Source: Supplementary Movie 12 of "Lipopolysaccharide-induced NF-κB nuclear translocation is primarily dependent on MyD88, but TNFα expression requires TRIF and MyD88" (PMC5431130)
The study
The authors film single immortalized mouse bone-marrow-derived macrophages (iBMDM) after lipopolysaccharide (LPS), and test what the two TLR4 adaptor proteins, MyD88 and TRIF, do in NF-κB movement into the nucleus and in TNFα promoter activation. They compare wild-type cells with cells lacking TRIF, MyD88 or both.

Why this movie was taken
It shows the double knockout (label DKO, TRIF−/− MyD88−/−). It appears to be the transmitted-light (bright-field) view accompanying the DKO fluorescence movies 10 and 11; the text does not cite movie 12, so this and the LPS treatment (500 ng/mL in the matching figure) are inferred. The cells carry EGFP-p65 and a TNFα promoter-driven mCherry reporter, but neither is visible here. Bright-field images were used to outline cell bodies for measurement. Single grey panel, 40× objective, one image every 3 min; printed clock 0 to 897 min. No scale bar seen in the frames shown.

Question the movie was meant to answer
Where are the DKO cell bodies, and how do their shape, position and contacts with neighbours behave over about 15 h after LPS is added?

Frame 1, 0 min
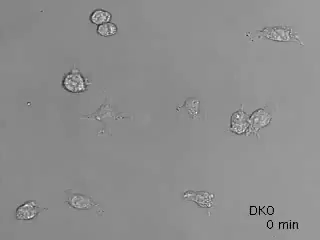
These are macrophages, adherent phagocytes that sense bacteria and crawl by remodelling actin. Normally LPS is passed to TLR4–MD-2 at the surface. MyD88 then signals from the plasma membrane, and TRIF signals after the receptor is internalised. Both routes can activate IKK, which frees NF-κB p65 to enter the nucleus and help switch on TNFα. These cells lack both adaptors, so the receptor should have almost no route to NF-κB. Neither p65 nor the TNFα reporter is visible here, so this view can test only how the cell bodies behave after LPS (inferred), not whether signalling is silent.

At time zero about eleven cells sit sparsely, in mixed states of adhesion. Several are compact and thick, refracting strongly at their edges, with granular interiors that are probably vesicles and other organelles. Others have spread: one near the centre-left is so thin that it barely shows, holding the substrate with several slender processes, while an elongated cell extends processes from both ends. Two pairs touch. The smooth, rounded pair could be recent daughters or weakly attached neighbours; a single frame cannot decide. This variety exists at the clock's start, so later differences in shape cannot simply be credited to LPS.

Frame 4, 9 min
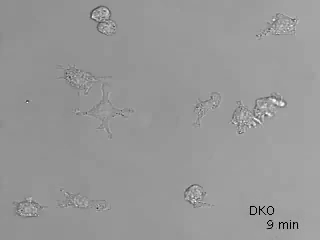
Without either adaptor, these macrophages still rebuild their edges within minutes, so the machinery for spreading and ruffling does not need MyD88 or TRIF. In the touching pair, the right-hand cell raises curved folds at its free end by 3 min, which thicken by 6 min and remain prominent at 9 min. These are probably actin-rich ruffles driven by Rac and Arp2/3; such folds can engulf fluid by macropinocytosis, but no vesicle closing is visible. Its partner ruffles too, first away from the contact and then beside it.

Adhesion changes in both directions. The compact cell above the star-shaped one stays round until 6 min, then flattens and sends out spikes, while the lower central cell has rounded up by 3 min. The upper-right cell extends a forked front, then shortens, probably by myosin contraction. The smooth pair barely changes. With no untreated cells here, this may be baseline motility rather than a response to LPS.

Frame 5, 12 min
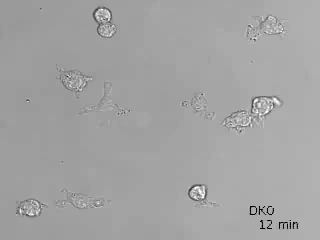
Several macrophages now pull in their edges, so contraction and loss of adhesion outpace spreading in these cells. The cell above the star-shaped one withdraws most of the spikes it had just made, and the lower-left cell becomes rounder. The lower central cell contracts further, leaving a thin, branched strip on the substrate, probably a tail or retraction fibres still held by adhesions. Myosin II pulling while integrin contacts release would explain this.

The star-shaped cell's lower arm fades to a faint trace, while its upper arm broadens. Thin arms vary in contrast with focus, and the companion EGFP-p65 recording still shows a short process there, so this is probably a shortened or very thin arm rather than a complete loss. In the touching pair, ruffling subsides on both cells, though one fold persists at the right-hand cell's free end and fine strands remain beside the contact. Their ruffles were thus brief bursts.

Protrusion continues elsewhere: the upper-right cell widens its leftward extension beyond a narrow neck, and the central cell replaces its long axis with new lobes. LPS dependence remains untested.

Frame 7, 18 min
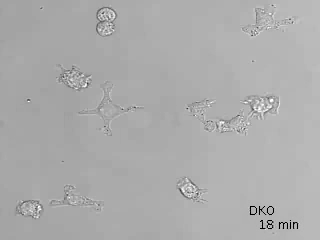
The balance swings back toward spreading, so the earlier contraction was a reversible phase of edge cycling rather than lasting detachment. The lower central cell, round at 12 min, puts out short protrusions around its edge by 15 min. By 18 min it is elongated, with a broad front on one side and thin, probably retraction, fibres opposite: it has polarised within minutes. The star-shaped cell's lower arm is clear again by 15 min and it braces itself on four, either because the arm re-extended or because it thickened enough to be seen.

In the touching pair, the right-hand cell raises two curled folds by 15 min, which give way to a broad sheet. Its ruffling is therefore recurrent, not a single brief burst. A bright, round body beside that sheet could be a macropinosome or just a thick fold. The pair's bodies separate, leaving slender processes between them, while the left-hand cell extends toward the central cell. A rounded lobe now lies where they meet, its owner unclear. The smooth pair stays joined.

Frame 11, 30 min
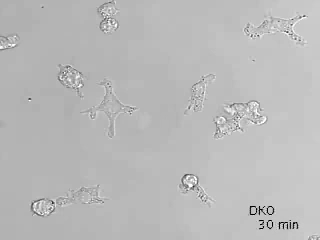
The macrophages make contacts, break them and reuse them, which suggests their links are transient adhesions rather than stable junctions. By 21 min the left-hand cell of the touching pair has lost the central cell, and the lobe between them is gone, probably drawn back into one of the two. It stays tethered to its partner by a tapering process. Between 27 and 30 min the gap closes and curved folds rise on both cells. Tether contraction or crawling could explain this. For the right-hand cell, it is a third burst of ruffling.

The lower central cell did not keep its polarity: it rounds by 24 min, respreads by 27 min, and rounds again by 30 min with a branched process still attached. Such quick reversals fit myosin contraction competing with actin protrusion.

The lower-left cell reaches its elongated neighbour. The smooth pair's upper cell now sprouts spikes while its partner stays round, so they spread independently. Cells entering at the left and lower-right edges reflect migration, not division.

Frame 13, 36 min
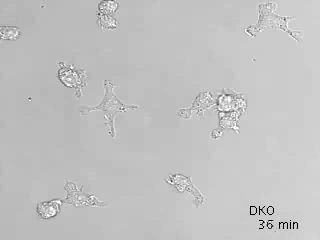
The macrophages gather into a three-cell cluster as contraction and protrusion bring neighbours together, so contact formation does not need MyD88 or TRIF. By 33 min the central cell has drawn in its long axis to a compact body with two bulbous processes, one reaching toward the touching pair. The pair's right-hand cell loses its curved ruffles, then by 36 min shifts toward the central cell and thickens, meeting it with a fringe of spikes that are probably filopodia or retraction fibres. Most of the gap closes by this cell's movement; chance collision is as plausible as attraction.

The lower central cell respreads by 33 min and is polarised again at 36 min, with a folded front and a tail, so its rounding was again reversible. The smooth pair swaps states: the upper cell smooths while the lower roughens. The upper-right cell builds a new broad lobe by 33 min. The star-shaped cell keeps its four arms, probably through firmer adhesion. Nothing here distinguishes LPS from baseline motility.

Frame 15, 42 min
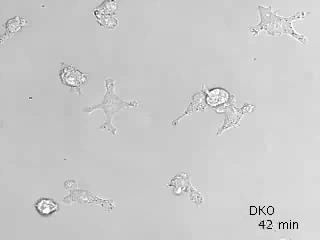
The cluster reorganises as one macrophage loses its spread shape and its neighbours flatten around it, so making contact does not commit these cells to one adhesive state. The thick cell in the cluster is drawn out between its two neighbours at 39 min, with a bright, raised part of its body. By 42 min it is a smooth-edged oval that seems to rest partly on them. Cortical myosin tension with weakened substrate adhesion would explain this; so would climbing onto its neighbours, or early mitotic rounding, but no chromosomes or furrow are resolved. Both neighbours spread thinner, one drawing out a long tapering tail and the other several processes.

The lower-left cell hangs on to its elongated neighbour by a thin bridge at 39 min, then loses it and rounds up, another transient contact. The lower central cell rounds and respreads within 6 min, another turn of its contraction cycle. The left-edge cell crawls in, trailing a tail. The star-shaped cell keeps its four arms, though its lower one forks.

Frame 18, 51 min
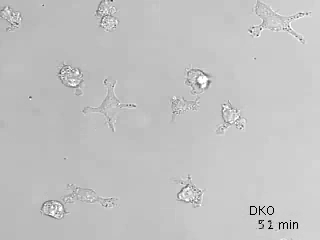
The three-cell cluster comes apart completely, so even this close contact was held by weak, reversible adhesion. By 45 min the smooth oval cell has become lobed, and its right-hand neighbour has thickened and drawn in its long processes. By 48 min all three are separate and compact, with no visible tethers. Myosin contraction breaking the contacts is a likely cause; contact repulsion could contribute, though at 51 min the left-hand cell again extends a process toward the upper one. Three cells went in and three came out, and the oval shape was gone within 3 min, which argues against the mitotic rounding I suggested earlier.

The upper cell respreads around a thick, refractile part by 51 min. The lower-left cell also recovers from rounding, ruffling by 48 min and crawling back toward its elongated neighbour. The left-edge cell draws in its tail and then moves back toward the edge. The star-shaped cell keeps its four arms, still the most stably anchored, while the lower central cell rounds and respreads once more.

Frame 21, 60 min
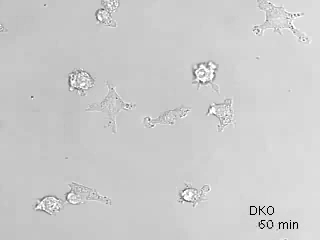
Rounding in these macrophages is reversible and can recur in one cell, probably when cortical myosin tension briefly overcomes adhesion. The upper cell of the former cluster loses its thin sheet by 54 min, becoming a smooth, highly refractile body with one pointed end. It is oval at 57 min with a faint fringe, perhaps retraction fibres still anchoring it, and by 60 min it sprouts lobes, spikes and a process. It stays a single cell, again arguing against division.

Its former neighbours spread meanwhile, so contraction is local to each cell. The left-hand one stretches into a two-ended shape by 57 min and edges toward the star-shaped cell; the right-hand one flattens into several arms.

The lower-left cell touches its elongated neighbour at 54 min, then backs off by 57 min to a thin link at most. By 60 min the neighbour carries a smooth, rounded swelling facing it: a thick lobe, bleb or large macropinosome are all possible. The star-shaped cell broadens but keeps four arms, while the left-edge cell crawls almost out of view.

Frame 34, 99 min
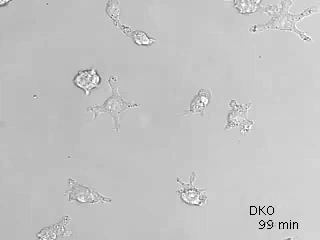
These macrophages now migrate over several body lengths, so directional crawling also persists without MyD88 or TRIF. The upper cell of the former cluster travels fastest, covering about three body lengths between 60 and 99 min: by 66 min it pushes a pointed process toward the upper-right cell, and by 78 min it meets that cell's arm. It is mostly thick and refractile on the way, with a partial spread at 75 min, probably moving by cortical contraction on weak adhesions. It spreads thinly at 87 min and compacts again by 93 min, still beside its neighbour. One such approach cannot show attraction.

The central cell, the left-hand member of the former cluster, reverses its drift toward the star-shaped cell and ends compact, trailing a thin tail. The star-shaped cell stays put on four arms, so strong anchorage seems to limit its travel.

From 87 min the smooth pair pulls apart, leaving a beaded tether drawn out by the lower cell's crawling. The lower-left cell leaves its elongated neighbour, whose rounded swelling is gone by 66 min, which fits a transient lobe or bleb.

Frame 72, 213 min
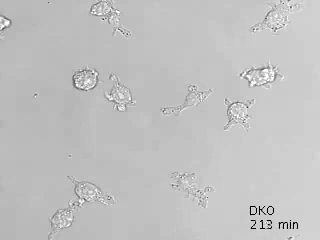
Stable anchorage in these macrophages is a lasting state, not a fixed cell type. The star-shaped cell holds four arms through 174 min, then by 195 min has withdrawn most of them into a thicker body; at 213 min it has short processes and a rounded lobe. Adhesion release with myosin-driven retraction probably explains this. Its compact neighbour remains round and spiky almost in place, so weak spreading does not guarantee travel. The right-hand cell now has four arms around a thick body, while the lower central cell flattens until it barely shows.

The migrating cell overlaps the upper-right cell at 117 min, lies below it by 138 min and has detached by 156 min. It reaches the right edge, then apparently returns leftward. The smooth pair's earlier separation was reversible: its bodies touch again at 213 min, as do the lower-left cell and its elongated neighbour, through a lobed process.

A cell enters from the left, looks two-lobed at 174 min, then leaves as one body, giving no evidence of division.

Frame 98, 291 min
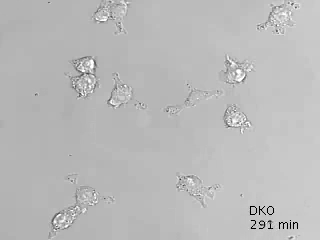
Contact and spreading remain reversible in these adaptor-deficient macrophages, while migration again brings cells together. The cell at the left edge is compact at 225 min. By 252 min it has polarised, with a thick, broad front and a tapered rear, and it crawls several body lengths to touch the round, spiky cell at 291 min. That neighbour barely moves, so the newcomer closes the gap; one meeting cannot separate attraction from chance.

The compact cell on the right side flattens between 240 and 252 min and extends many arms by 264 min, one reaching toward its four-armed neighbour. By 291 min it is thick again and has shifted inward. Actin-driven spreading followed by adhesion release and myosin contraction probably explains this. The four-armed cell has meanwhile withdrawn its long arms.

The lower-left pair is joined in every view, so some contacts persist. The elongated partner rounds up, leaving distal tips that seem separate, though very thin connections could be unresolved. The two-ended central cell stays spread nearly in place.

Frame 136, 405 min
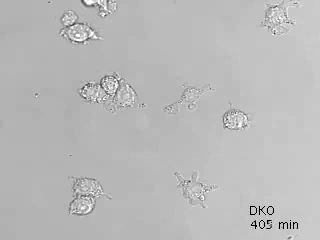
The right-side macrophage switches from compact to highly migratory, so sustained, directed crawling is still possible hours into the recording without MyD88 or TRIF. By 309 min it has flattened into a very thin sheet with a broad front and a tail. By 366 min it has crossed to the left side of the field, about six body lengths in an hour, its front leading and its rear drawn into long fibres by 348 min. Arp2/3-driven actin assembly in front and slow adhesion release behind would explain this shape. Its earlier long travel was in a thick form, so one cell can migrate either way. It barely advances after 366 min and thickens again.

A small round body, well under the neighbours' diameter and without processes, drifts in from the top edge by 390 min, and by 405 min the large cell has moved up against it. It carries almost no EGFP-p65 in the companion recording, unlike the cells, so it is probably a dead cell or large fragment.

The newcomer climbs between the round, spiky cell and the former star-shaped cell, rounding up by 330 min. It touches both through 405 min without dividing, so this cluster outlasts the first. The lower-left partners lose visible contact at 324 and about 330-333 min, rejoin, then draw closer as the elongated one shortens.

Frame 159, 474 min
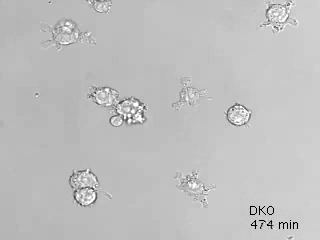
The round macrophage in the three-cell cluster probably dies here. It is smooth at 405 min, but by 408 min its surface starts to break into refractile blebs and by 411 min it is blebbing all over, as in apoptosis, when ROCK-driven actomyosin contraction tears the membrane from the cortex. In the companion EGFP-p65 recording several blebs carry p65 at 411-417 min, so they contain cytoplasm. Its earlier rounding may have been loss of adhesion before death. One event without a control cannot be tied to LPS, and the TRIF-dependent death known from other macrophage work should be unavailable.

The former star-shaped neighbour then appears to take hold of the remains. A very bright sphere lies over it at 429 min, the blebbed material has passed to its lower side by 432 min and clings there at 450 min, and by 474 min bright bodies crowd within or on it, beside a smooth round bleb or fragment. This fits efferocytosis, though internalisation is not resolved.

At upper left, the small round body repeatedly slides over the larger macrophage and off again, clear of it at 441 and from 453 to 462 min, so it is being handled but not engulfed. The lower-left pair rounds up but stays joined.

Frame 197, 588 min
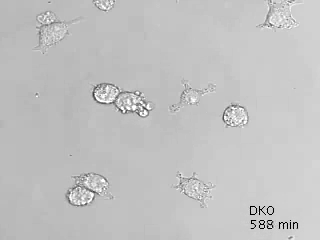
The former star-shaped macrophage still carries the dead cell's remains, so clearance is slow and incomplete here. Its own rounded body stays distinct while refractile fragments shift around its free side. The smooth sphere beside it at 474 min swings round beneath the cell by about 486 min, and pale and bright spheres are seen there repeatedly afterwards, their contrast changing with focus. By 570 min the fragments, including larger spheres, gather mainly on the side away from its neighbour, and fewer bright bodies cover the cell at 588 min. One large sphere holds as much EGFP-p65 as the cells in the companion recording by 552 min, so it is an intact fragment of the dead cell or a bleb of the carrier. Cortical flow or membrane movement could sweep attached debris this way; some may have been engulfed, but closure of a phagosome is not resolved. The neighbour stays in contact and loses most of its spiky edge by 588 min, becoming smooth and round.

The small upper-left body repeatedly overlaps the larger macrophage but is outside it again at 588 min, which argues against engulfment. A third cell touches this macrophage briefly at 531 min and again at about 579 min. In the lower-left pair, one partner respreads while the other stays round, so even lasting contact leaves adhesion independently controlled.

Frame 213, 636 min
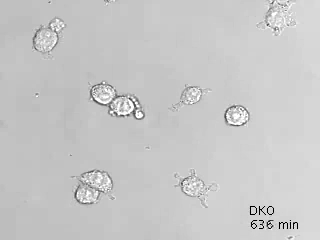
The former star-shaped macrophage still has not cleared the attached bodies, almost four hours after the blebbing, so uptake seems stalled or very slow. The beads persist as an arc along its free side, with a few more below. The paler of the two larger spheres is faint from 612 min, shows once more at 624 min and is not seen at 636 min, probably as it moves or leaves focus. The brighter sphere persists. It holds as much EGFP-p65 as the cells at 612 min in the companion recording, so its membrane was still intact then. With the carrier itself so round, some beads could be its own blebs, an early sign of stress I cannot exclude.

Adhesion weakens in several other cells. The large upper-left macrophage withdraws its long processes by 612 min and stays rounded; the small round body stays attached and shifts round its edge by 636 min. The two arm-bearing central cells are still spread at 627 min, then thicken and shorten by 636 min, probably through myosin contraction. The lower-left pair stays joined. Without untreated cells, this shared rounding cannot be attributed to LPS.

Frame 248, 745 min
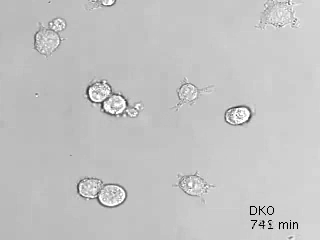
The former star-shaped macrophage loses its arc of beads between 654 and 672 min, so the debris is not simply stalled. Uptake, shedding or retraction of its own blebs could all explain this. The large sphere stays bright to 696 min, with a paler one beside it in many views from 642 min. By 705 min both are dull and lumpy, and they remain outside the cell, attached, at the end. In the companion recording the large sphere, as rich in EGFP-p65 as a cell at 612 min, is almost empty when it lies in focus at 705-732 min. It has therefore probably lost membrane integrity while still outside, as uncleared apoptotic bodies can.

In the lower-left pair, one partner stays spread over the other through 711 min. Within 3 min the pair has reoriented, and by 714 min that spread partner appears as a smooth, refractile oval without its processes. From about 720 min its EGFP-p65 fills the whole cell with no dark nucleus, as expected after nuclear envelope breakdown, so mitotic rounding is likely, though no division is seen yet. The right-hand macrophage also tightens into a smooth sphere at 723 min, then elongates.

The upper-right cell flattens while the two central cells keep arms, so rounding is not field-wide.

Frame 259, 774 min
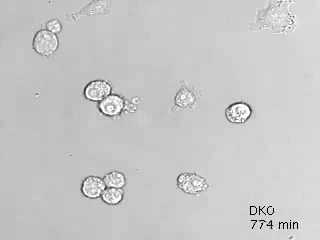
One macrophage in the lower-left pair divides, so its smooth rounding since 714 min was mitotic and lasted about 40 min. The cell is still a single oval at 750 min. By 753 min its long axis has turned and one side is slightly flattened or indented, consistent with anaphase elongation and early furrowing. At 756 min two smaller cells lie in its place, so cleavage takes only minutes. A contractile ring of actin and myosin II, placed by the spindle, probably drives this, although chromosomes and midbody are unresolved. The daughters press together by 762 min, are rough-edged at 768 min, and remain compact and in contact with their old partner at 774 min. Proliferation is therefore possible without MyD88 or TRIF; one division says nothing about its rate.

Elsewhere, the large upper-left cell and the lower central cell lose most of their spikes by 774 min, while the cell at the top edge spreads into view behind a tapering process. The debris stays outside its carrier.

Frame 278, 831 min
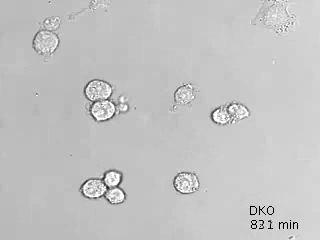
The right-hand macrophage also divides, so the first division was not a one-off in these adaptor-deficient cells. Its edge is still dented at 783 min; it becomes a smooth sphere by 792 min, fitting mitotic rounding under cortical myosin tension, then a smooth oval from 804 min that is still single, but longer, at 819 min. By 822 min two smaller bodies are joined only at a narrow region, so most of cleavage falls within those 3 min. The daughters already have pointed outer ends, probably early spreading, and by 831 min they press together with rough edges. A remaining midbody bridge could hold them, but is unresolved.

The lower-left daughters have still not spread about 75 min after cleavage. They ruffle, then become rounder and part slightly, each still touching the old partner. The middle central cell briefly flattens at 813 min and retracts by 822 min.

The debris outside its carrier again looks like bright, smooth spheres. Focus probably explains this, because the spheres remain almost empty of EGFP-p65 in the companion recording and so have not regained contents.

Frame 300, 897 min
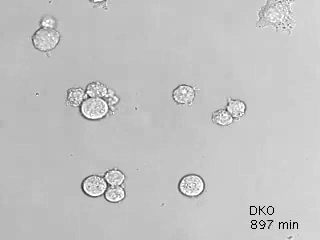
A third macrophage divides, so late rounding in this field is partly mitotic. The debris carrier's upper partner is a smooth sphere to 849 min, two-lobed with a deep cleft at 852 min, and two separate bodies by 855 min, fitting cleavage by an actomyosin ring; both are rough-edged by 864 min. One daughter ends beside the other, probably after crawling or being pushed during separation. The debris is now wedged against the second daughter and looks lumpier, still outside; some lumps may be that daughter's own blebs.

The carrier becomes a large smooth oval from 864 min, and the lower central cell a smooth sphere by 885 min. In the companion recording both become dimmer and evenly filled with EGFP-p65, the carrier by 876 min and the lower central cell by 888 min, as the cells that divided did, so both are probably in mitosis. The movie ends before any furrow.

The right-hand daughters nearly part by 852 min, then press together again and pivot. The lower-left daughters remain compact 141 min after cleavage, while the upper-right cell stays flat. Motility, contact and division therefore persist without MyD88 or TRIF, but nothing here isolates an LPS effect.

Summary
Macrophages crawl by balancing actin-driven protrusion and adhesion against myosin contraction; none of these molecules is visible here. Without MyD88 or TRIF, these cells still do this. Over the first hour they ruffle, spread and round up within minutes; a three-cell cluster forms by 36 min and separates by 48 min. Individual cells later migrate several body lengths (60–99 and 306–366 min), while the star-shaped cell stays anchored until about 174 min. Some contacts then last for hours, notably the lower-left pair after brief gaps at 324–333 min.

One cell begins to bleb at 408 min, probably dying by apoptosis, and a neighbour carries what appear to be its remains without visibly clearing them all. From about 600 min several cells become compact. Three divide, with two bodies first seen at 756, 822 and 855 min. By 897 min most cells are rounded, though the upper-right cell is still flat. Some rounding is therefore mitotic; the cause of the rest is unknown.

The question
The movie answers the descriptive question clearly for most cells. Bodies start sparse and variably spread (0 min), then change shape repeatedly, with brief contacts (36 min). Both mobile and anchored cells occur through 213 and 405 min. Longer-lived contacts are evident by 588 min, and compact cells and touching daughters dominate at 897 min. Outlines are less certain where cells are very thin (lower central cell, 213 min), overlap or carry debris, and identities are uncertain at the field edges.

It does not show whether LPS causes any of this: there is no untreated field and LPS is inferred. In the companion movies of this same field, nuclei that can be resolved stay dark for EGFP-p65, and the TNFα reporter is not visible except faintly in a top-edge cell with very bright EGFP, which could be bleed-through. In the wild-type companion field, cells also reshape but mostly stay near their starting places; with one field each, this is only a hint.

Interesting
1. Three divisions fall within about 100 min here, and two more cells look mitotic at the end. No division is seen among about nine wild-type cells in their 15 h movie, whereas the TRIF-knockout field has two (by 45 and 420 min). In human macrophages, LPS-driven G0 arrest requires TRIF [PMC7109521], so losing TRIF may spare cycling; small numbers and chance remain strong alternatives. Division is near certain, its meaning weak. Count divisions with a FUCCI reporter in all genotypes, with and without LPS.

2. Apparent remains of the blebbing cell stay outside its neighbour for about eight hours. The largest sphere holds EGFP-p65 to 612 min and is empty by 705 min, so its membrane probably failed before uptake. A small p65-poor body, probably also dead, stays on another macrophage from about 405 min. Clearance may be inefficient, although some lumps could be live-cell blebs. A wild-type cell also rounds and blebs (about 880 min), so death is not special to this genotype. Annexin V, a caspase reporter and pH-sensitive labelling of dying cells would separate death, attachment and uptake.

3. Daughters stay compact and touching long after cleavage, 141 min for the lower-left ones. Persistent midbody bridges or slow recovery of adhesion could explain this, and the smooth pair at 0 min may likewise be sisters. Daughters in the TRIF-knockout field also stay compact and close for hours. The delay is clear, the cause a guess. Membrane, tubulin and paxillin markers would test it, with earlier filming to establish lineage.

